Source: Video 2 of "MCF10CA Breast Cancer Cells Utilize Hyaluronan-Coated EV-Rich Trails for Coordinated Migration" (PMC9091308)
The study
The authors compare two human breast cell lines of the MCF10 series, non-malignant MCF10A and malignant MCF10CA, in hyaluronan production, extracellular vesicle release and the way the cells move.

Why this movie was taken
It is an example of the single-cell tracking. The caption gives MCF10CA cells; no treatment is mentioned. Cells were seeded in a 96-well plate, given NucLight Rapid Red (a live-cell nuclear dye) and imaged in an Incucyte S3. The bright spots on the dark field should be nuclei. Trajectories were extracted with TrackMate in ImageJ: circles mark detected cells and coloured lines their tracks. The paper does not say what the line colours mean. Whole tracks appear to be drawn already in the first frame, so line length does not show elapsed time. Single panel, no printed clock or scale bar. The methods give one image every 20 min, 25 frames over 8 h; the caption says 12 h, so the duration is uncertain.

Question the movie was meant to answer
How do individual cells move over time, and how do their directions of movement compare with those of other cells in the field?

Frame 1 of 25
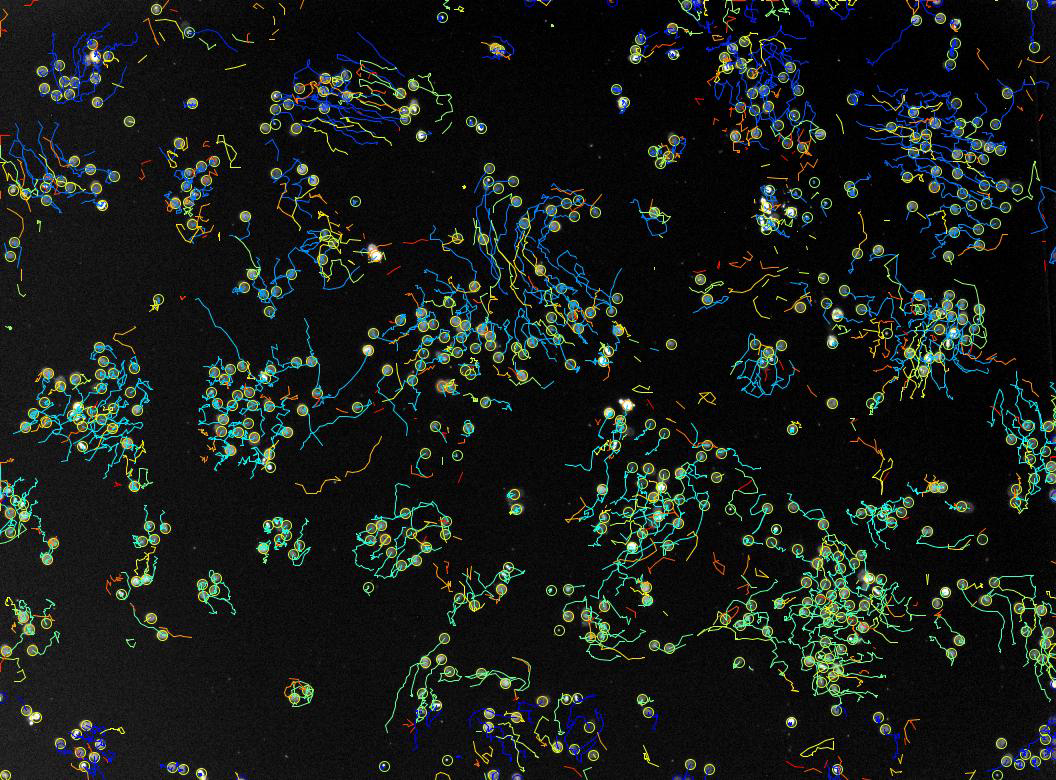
MCF10CA cells are malignant relatives of the MCF10A breast epithelial line, and here they sit as islands of a few to several dozen cells, with single cells and pairs between them and much open substrate around. The dye marks only nuclei, so each circled nucleus stands in for a cell whose edges, protrusions and junctions are unseen. In epithelial cells generally, actin-driven protrusion at the front, integrin grip on the substrate and myosin contraction pull the cell and its nucleus forward, while cadherin junctions can transmit forces that align neighbours. The experiment asks whether these cells wander independently or share a heading.

At the start, the cells are loosely clustered rather than confluent, so most have both neighbours and free space. The whole-movie tracks already preview two behaviours: cells in some islands, such as the elongated ones in the upper field, follow long, nearly parallel paths, whereas those in other islands take short, tangled ones. A line alone does not give its direction; later nuclear positions must supply that. A few nuclei are compact and very bright, probably condensed in rounded mitotic or dying cells, or overlapping. Short tracks without a circle probably belong to cells detected only later or to broken tracks.

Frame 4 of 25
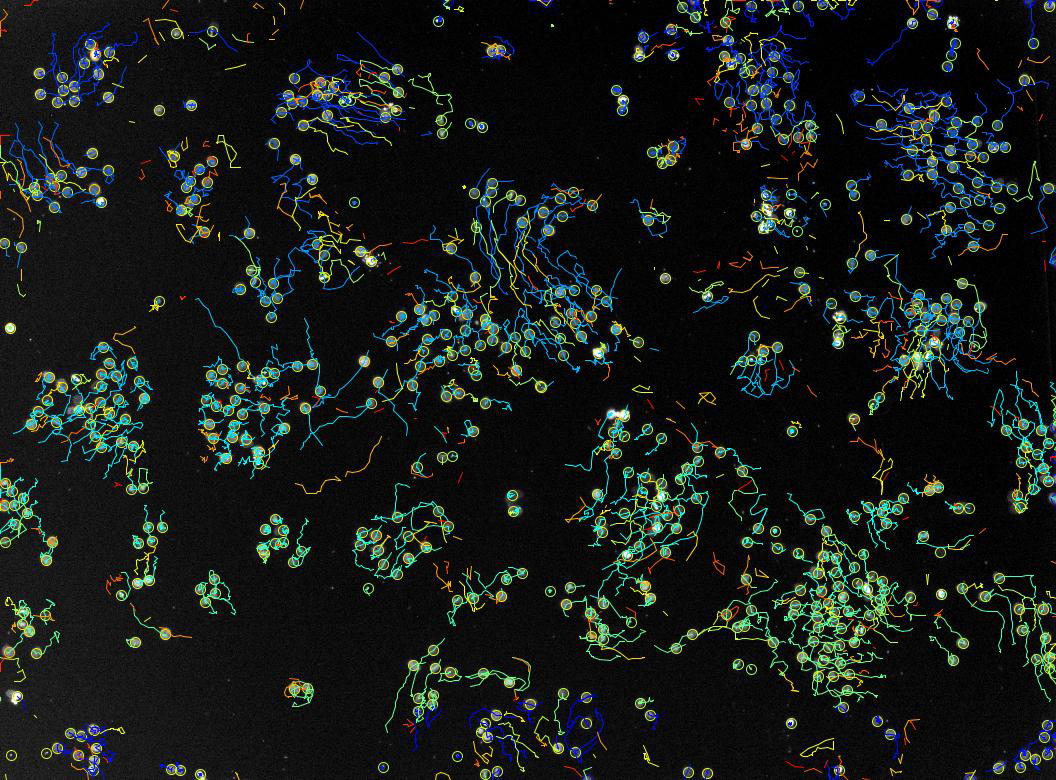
The MCF10CA cells are crawling slowly and unevenly. Over three intervals (about an hour by the methods), the typical nucleus shifts by about half its diameter, and the islands keep their neighbours. In the elongated upper-left island, nuclei at both ends have moved inward, so the group shortens. Its parallel tracks therefore do not yet mean one shared heading. Such convergence could come from myosin pulling through cell junctions, or from edge cells turning back, but neither is labelled. At the tip of the large central island's top arm, cells on one side have already stepped inward by about one and a half to two nuclear diameters, while nuclei at the arm's base edge up to meet them, so this arm is drawn together from both directions.

Beside the upper-left island, a bright, compact nucleus is replaced by two dimmer nuclei that separate, most likely a mitosis yielding two daughters. A bright clump left of the central island sheds small specks while its core stays together, which could be the debris of dying cells.

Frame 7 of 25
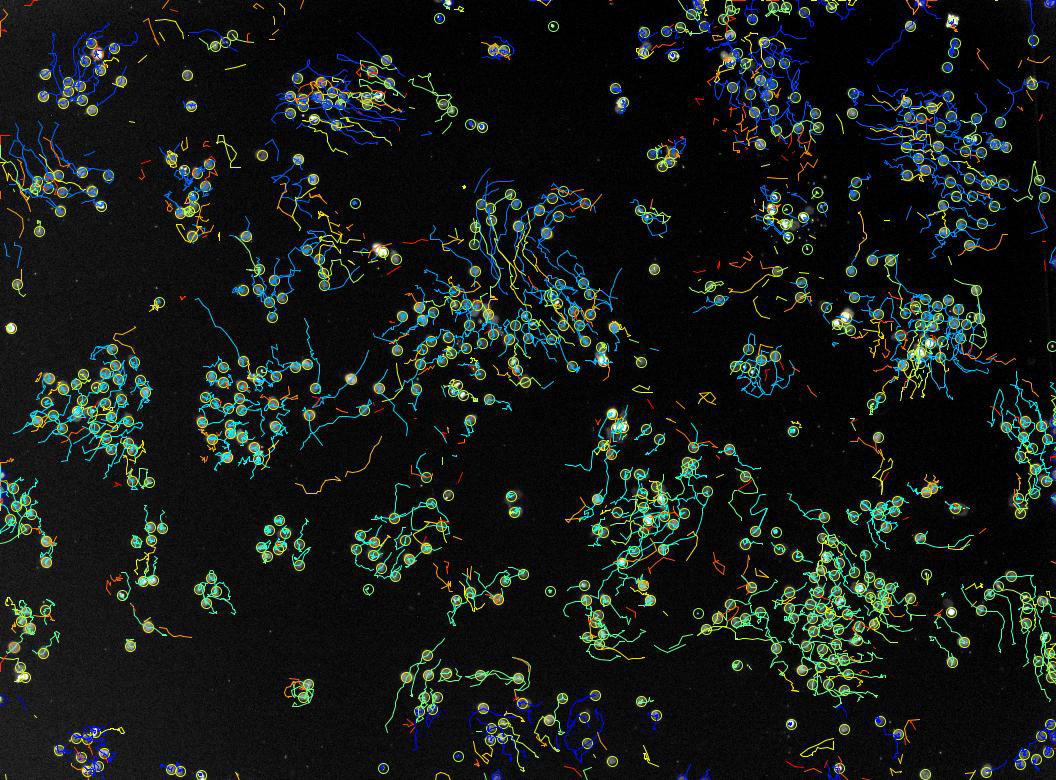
The MCF10CA cells are now sharing headings locally, and the best examples point inward, toward the bodies of their islands. In the large central island, cells along one side of its top arm step one after another along their long parallel paths toward the main mass. The leading cells cover two to three nuclear diameters, while cells on the arm's other side shift only about half a diameter. Cells in the main mass at the arm's base move the opposite way, up toward it, nearly a nuclear diameter each, so the island closes on itself rather than streaming one way. The two outermost cells trailing beside the large lower-right island also move in together. Because these groups head in different directions while other islands mostly jostle in place, stage drift or one field-wide cue is a poor explanation. Tension through cadherin junctions, or followers tracking the cell ahead, could produce such local agreement, but neither is labelled.

One cell does the reverse: it leaves the central island and crosses open substrate to the small island on its left, about five nuclear diameters in roughly an hour, perhaps crawling, perhaps drifting on weak attachments. A bright clump in the upper right loosens and dims, perhaps as dying cells fragment. Just below the central island, a bright nucleus gives way to two close ones, possibly a division.

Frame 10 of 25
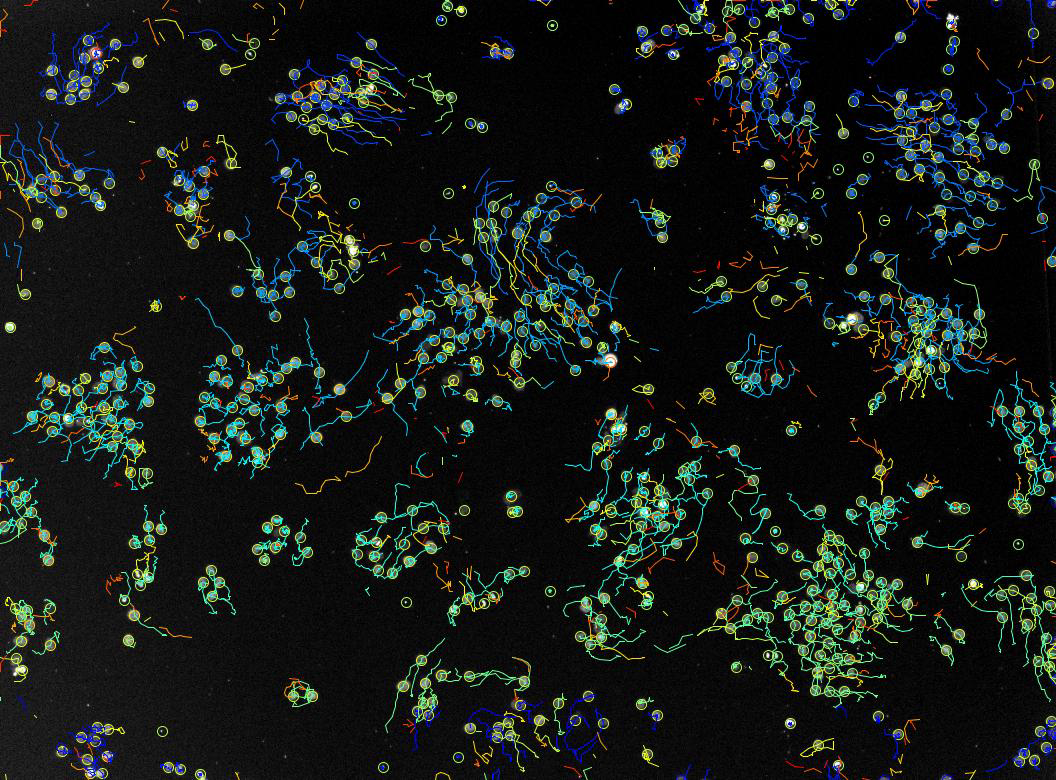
The MCF10CA cells are now converging within the central island while single cells break away from it. In the top arm, the leading cell slows to just over a nuclear diameter, but its followers keep stepping inward by about one to nearly two, and cells at the arm's base advance about one diameter to meet them. The stream has therefore spread back through the arm rather than stopped. One cell leaves that arm sideways, covering about three nuclear diameters toward the small island next to it. The cell that crossed the same gap earlier reaches that island together with a bright, condensed clump. Cells in the gap below and to the side also travel away from the central mass. Probably some cells with weak or newly released junctions repolarise toward free substrate, while attached neighbours restrain the rest; a local chemical cue is also possible.

The close pair below the central island has moved apart, supporting division. At that island's lower edge, a nucleus that was bright from the start turns lobed and speckled and then swells into a larger, near-saturated disc. Swelling is the reverse of mitotic condensation, so a dying cell taking up more dye, or a rounded cell lifted out of focus, is the likelier reading.

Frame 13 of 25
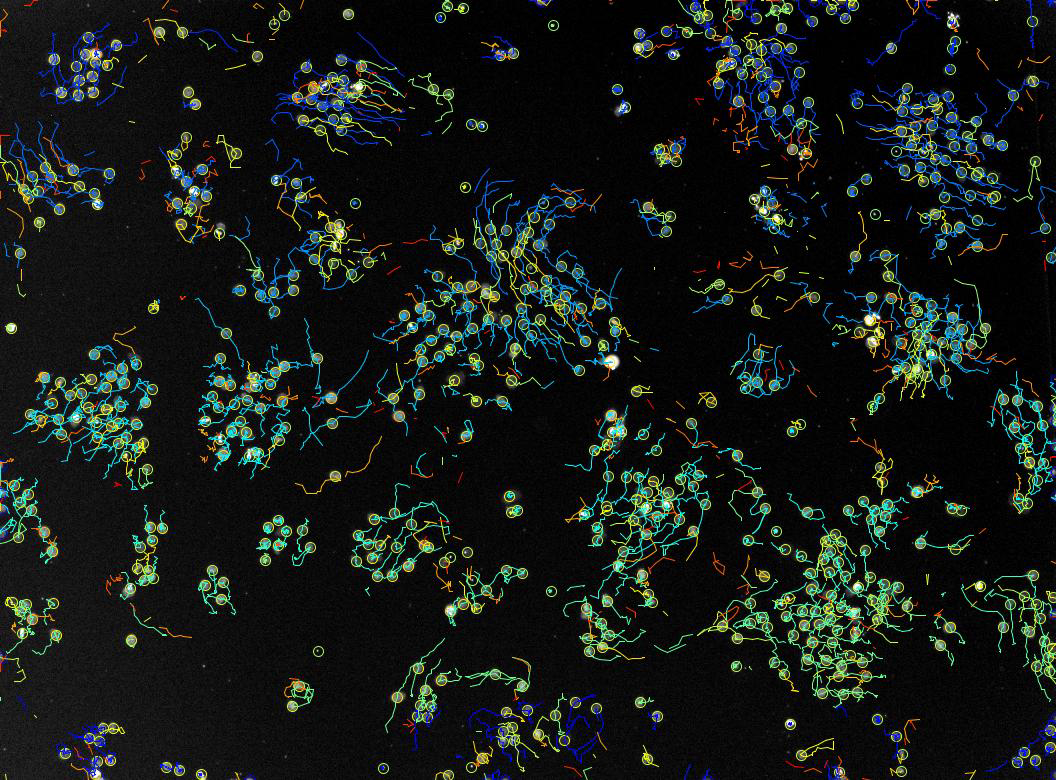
The MCF10CA cells are still pulling inward in some islands while cells at the edges of others escape. In the top arm of the central island, the stream strengthens: nuclei step about a diameter toward the main mass, and cells on the arm's other side, which had lagged, now join with similar steps. The cells at the base still edge up toward them, and the elongated upper island shortens a little more from both ends. By contrast, two cells along the upper side of the island left of centre move outward into open space, one by about two nuclear diameters. Such opposite headings fit a local contest between front protrusion and junctional tension, though neither is labelled.

The cell that left the arm sideways reaches the small island, following the earlier crosser's route. Behind it, an edge cell's nucleus condenses and is replaced by two close nuclei, most likely a mitosis. To the right, a bright, condensed pair shifts about two nuclear diameters into the large neighbouring island. These may be loosely attached rounded or dying cells dragged by neighbours, so their displacement need not be active crawling. The swollen bright nucleus at the central island's lower edge remains undivided.

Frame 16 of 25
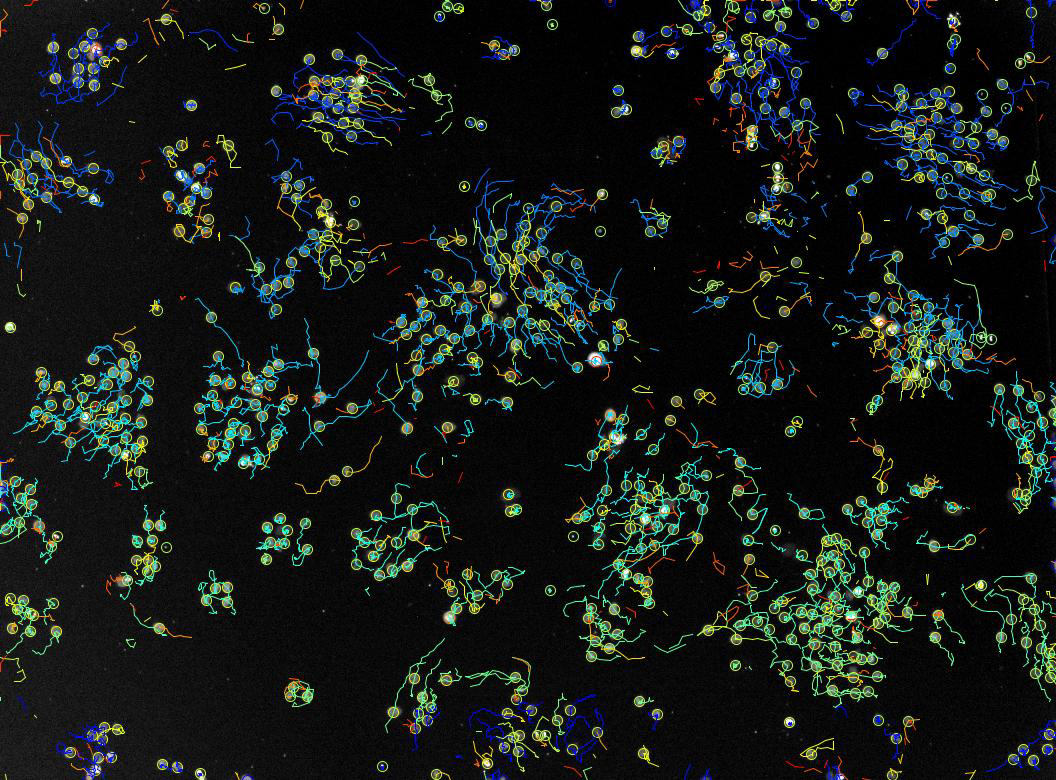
The MCF10CA cells are now crossing between islands, moving out as a group and dividing. A cell from the small island on the far side of the central arm crosses toward that arm, covering over four nuclear diameters in steady steps, and its nucleus then brightens, perhaps entering mitosis. Earlier crossers left the arm for the island on its other side, so the arm acts neither as a simple attractor nor as a simple repellent; each cell probably polarises on its own. The leading escapee above the island left of centre also keeps going outward, so single cells can hold a heading for an hour or more. In the far-left upper island, neighbours move outward together by about a nuclear diameter, a shared heading that points away from the island rather than into it.

Below the island left of centre, an isolated cell's nucleus becomes two separating nuclei, probably a mitosis, which gives the tracker a displacement caused by division rather than crawling.

Condensed bodies in the upper right travel fastest, some sliding several nuclear diameters along an island's lower edge while a tight group shifts out of the small cluster below. They are probably loosely attached or dying cells carried by unseen neighbours or fluid, though rounded, motile cells remain possible. The bright nucleus at the central island's lower edge is still undivided and drifts inward.

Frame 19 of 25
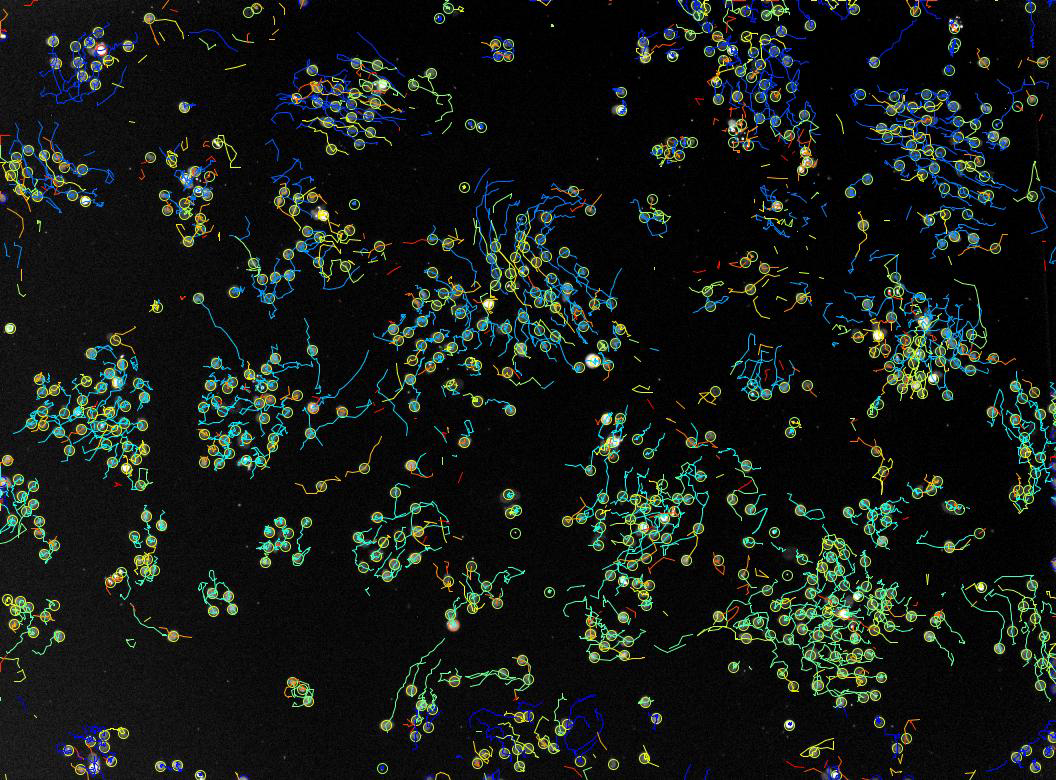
The MCF10CA cells are dispersing in the gaps, and some islands now move as whole groups instead of contracting. The elongated upper island has stopped shortening: its cells share one heading along its long axis, nearly a nuclear diameter each, and its front end pushes about two diameters into open substrate. Junctional coupling behind polarised front cells could do this, though neither is labelled. Between the two right-hand islands, two cells crawl about two to three nuclear diameters in one direction while a third heads the other way, fitting individually polarised cells better than a shared cue. The apparent daughters below the island left of centre are now over four nuclear diameters apart, too far for spindle separation alone; they probably respread and crawl off in opposite directions. The leading escapee above that island persists outward, whereas its fellow stalls. The cell that crossed to the central arm stops at its edge; its nucleus narrows to a bright bar and then becomes two, a migrating cell pausing to divide.

In the upper right, one condensed clump leaves the small cluster and reaches the large island's edge as another breaks into specks, supporting apoptosis for the latter. A blurred signal inside the central island becomes compact and bright, consistent with mitotic rounding or death; the bright nucleus at its lower edge remains undivided.

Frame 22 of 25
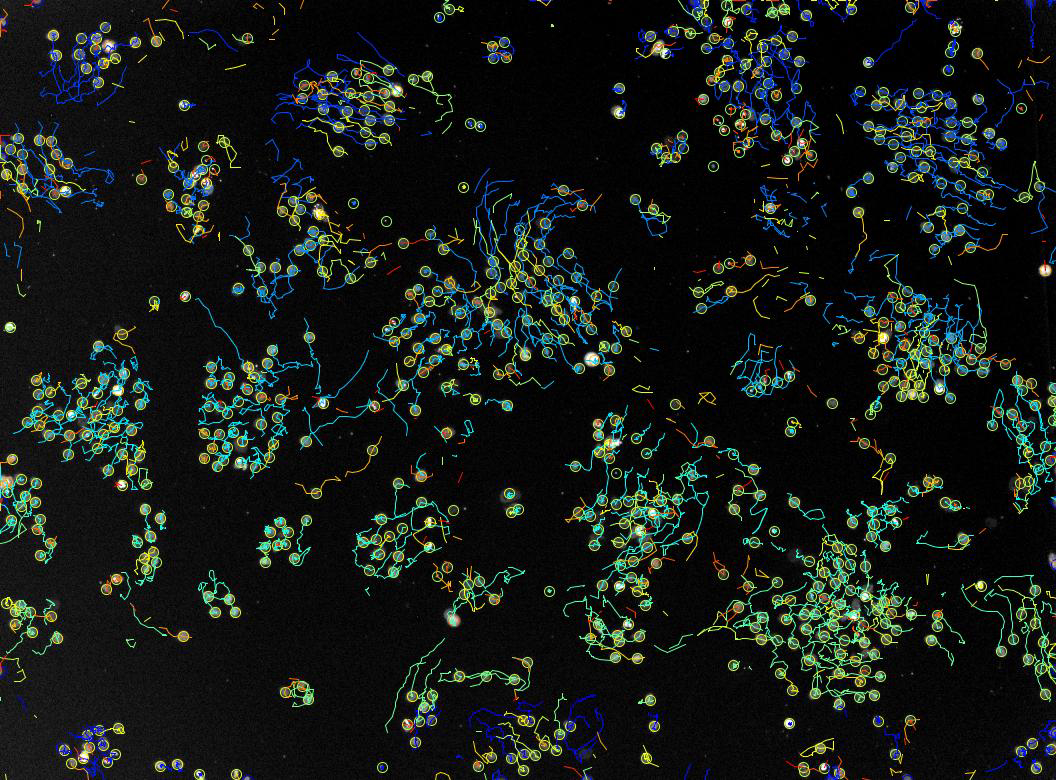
The MCF10CA cells keep crawling on individual and group headings, but the largest displacement is probably not crawling at all. A condensed nucleus disappears from inside the large right-hand island as a similar one appears beyond its edge, then slides farther out in shrinking steps. If they are the same cell, it covers about twelve nuclear diameters in roughly an hour while its neighbours stay put. That suits a rounded, poorly attached cell, dying or mitotic, being carried by fluid, and would distort migration speeds if tracked.

Attached cells move more slowly. Neighbours in the elongated upper, far-left upper and upper-right islands each share a heading, advancing about half to one nuclear diameter, and the three headings differ. One cell leaves the small island left of the large right-hand one, gaining about three nuclear diameters. The leading escapee above the island left of centre covers little more than one, then stops as its nucleus becomes compact and bright, probably rounding for mitosis. The apparent daughters below that island keep separating, to more than six nuclear diameters, which supports independent polarity. The compact signal inside the central island dims and blurs without resolving into two nuclei, weakening the mitosis reading; a focus change or death remains possible.

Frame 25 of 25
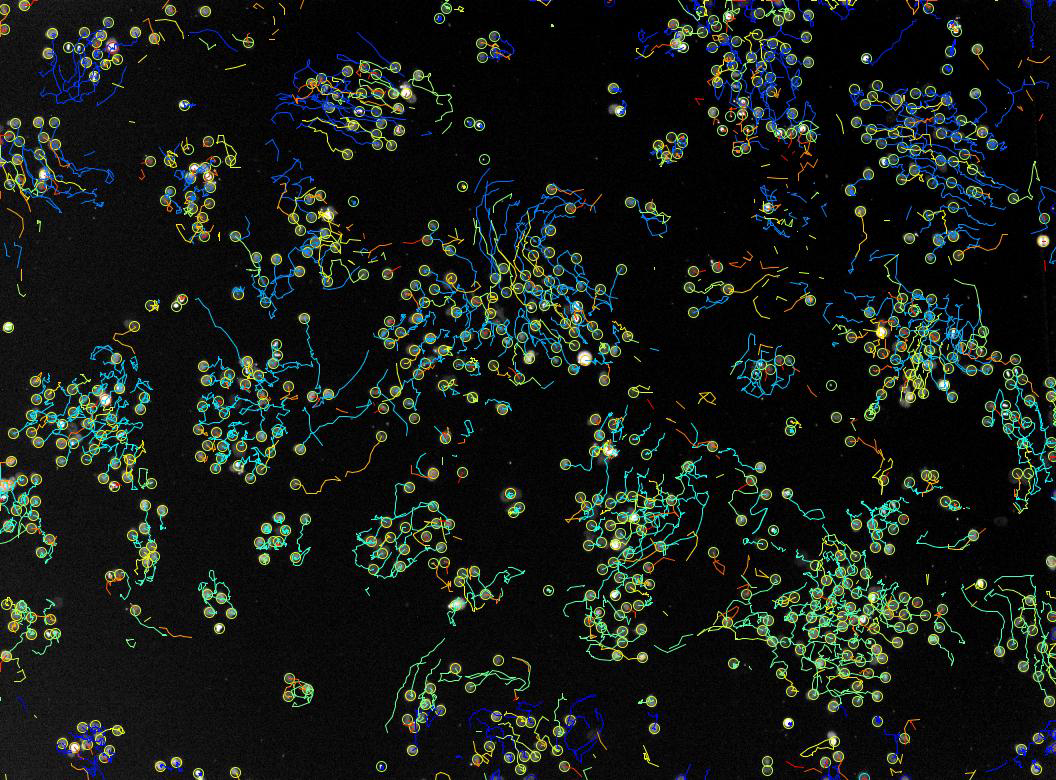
The MCF10CA cells end the movie with local order and no sign of a field-wide heading. In the top arm of the central island, nuclei now lie toward the main mass and leave the outer stretches of their parallel tracks empty, so that stream has a net inward heading. The elongated upper island differs: it has vacated the tracks at one end and filled them at the other, so the group has streamed along its own axis rather than converged. The far-left upper island has moved outward along its parallel tracks, and the upper-right island along its own. Cell-cell tension or following could explain such groups, but neither is labelled.

Division now interrupts migration around the island left of centre. Its leading escapee has stayed in place, and its bright nucleus resolves into two; three other bright nuclei at or near that island also split into pairs. The escapee's slower fellow instead moves off by nearly two nuclear diameters, and the earlier daughters reach about nine apart, consistent with persistent, independent front-rear polarity.

In the island below and right of the central one, a bright, condensed nucleus shifts steadily about two to three diameters toward the edge, possibly pushed by neighbours. The bright nucleus at the central island's lower edge remains undivided about five hours after it swelled, by the methods' timing, favouring death or arrest over normal mitosis.

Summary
MCF10CA cells crawl within loose islands and through the gaps between them; the dye reports nuclei only, so protrusions, junctions and forces are inferred. By the methods' timing (20 min per frame; longer if the caption's 12 h is right), the typical nucleus shifts about half to two-thirds of its diameter per hour. For about 4 h two islands contract. In the central island, one side of the top arm streams inward from the first hour, the other side joins between about 3 and 4 h, and cells at the arm's base advance to meet them. The elongated upper island shortens from both ends.

From about 4 to 5 h contraction gives way to group streaming: the elongated island moves along its long axis and the far-left upper island moves outward, while the upper-right island continues a slow shift present from the start. Meanwhile single cells escape or cross gaps, and two of these travellers stop and divide. Apparent deaths and passively carried condensed nuclei add displacement that is not crawling. Junctional tension coupling neighbours, with self-polarised cells at the edges, is a plausible but untested explanation.

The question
The movie answers largely, for one field. Cells move unevenly, pausing or persisting for hours, and headings agree among neighbours but not across the field. Among moving cells, heading correlation is about 0.3 to 0.4 within roughly three nuclear diameters, about 0.2 at three to six, and near zero beyond ten; the three-to-six value rises to about 0.3 in the last two hours. The central arm streams inward (frames 1 to 25), the far-left upper island outward (frames 10 to 25), the upper-right island along its own axis (frames 1 to 25) and the elongated island lengthwise (frames 16 to 25). In the gaps, cells crawl in opposite directions (frame 19), and one escapee goes outward alone until it stops and divides (frames 13 to 25). In the companion movie of MCF10A cells, measured the same way, cells move slightly farther per interval and alignment fades sooner, to about 0.05 at three to six diameters. Those cells are also sparser, and this is one field of each line, so density rather than malignancy could explain the difference.

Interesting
1. Whole islands shift with their neighbours, notably the far-left upper, upper-right and elongated ones, each on a different heading. This could be collective migration through junctions. I am confident of the shared movement, not its cause. Test: measure velocity correlation against distance at matched density in both lines, with E-cadherin blocked and membranes labelled.

2. The bright, crowded cluster in the upper right loosens early and then empties mostly by departure: between frames 13 and 18 a tight group of about four condensed bodies moves off to the island above, two go the other way, and one stays. Moving in formation suggests a loosely attached clump carried by fluid or neighbours, though group crawling is possible. Test: caspase-3/7 reporter with phase contrast and gentle washing, asking whether the group is dead, and whether it moves with the flow.

3. The bright nucleus at the central island's lower edge is bright from frame 1, swells between frames 7 and 10, and stays undivided to frame 25, about 5 h later. That favours death over mitotic arrest, with moderate confidence; defocus or overlapping nuclei remain possible. Other cells in the same field do divide, so the dye does not block mitosis outright, although a different far-red DNA dye, SiR-DNA, causes chromosome bridges (PMC10509460). Test: H2B and tubulin reporters with a death dye, plus a dye-free control.

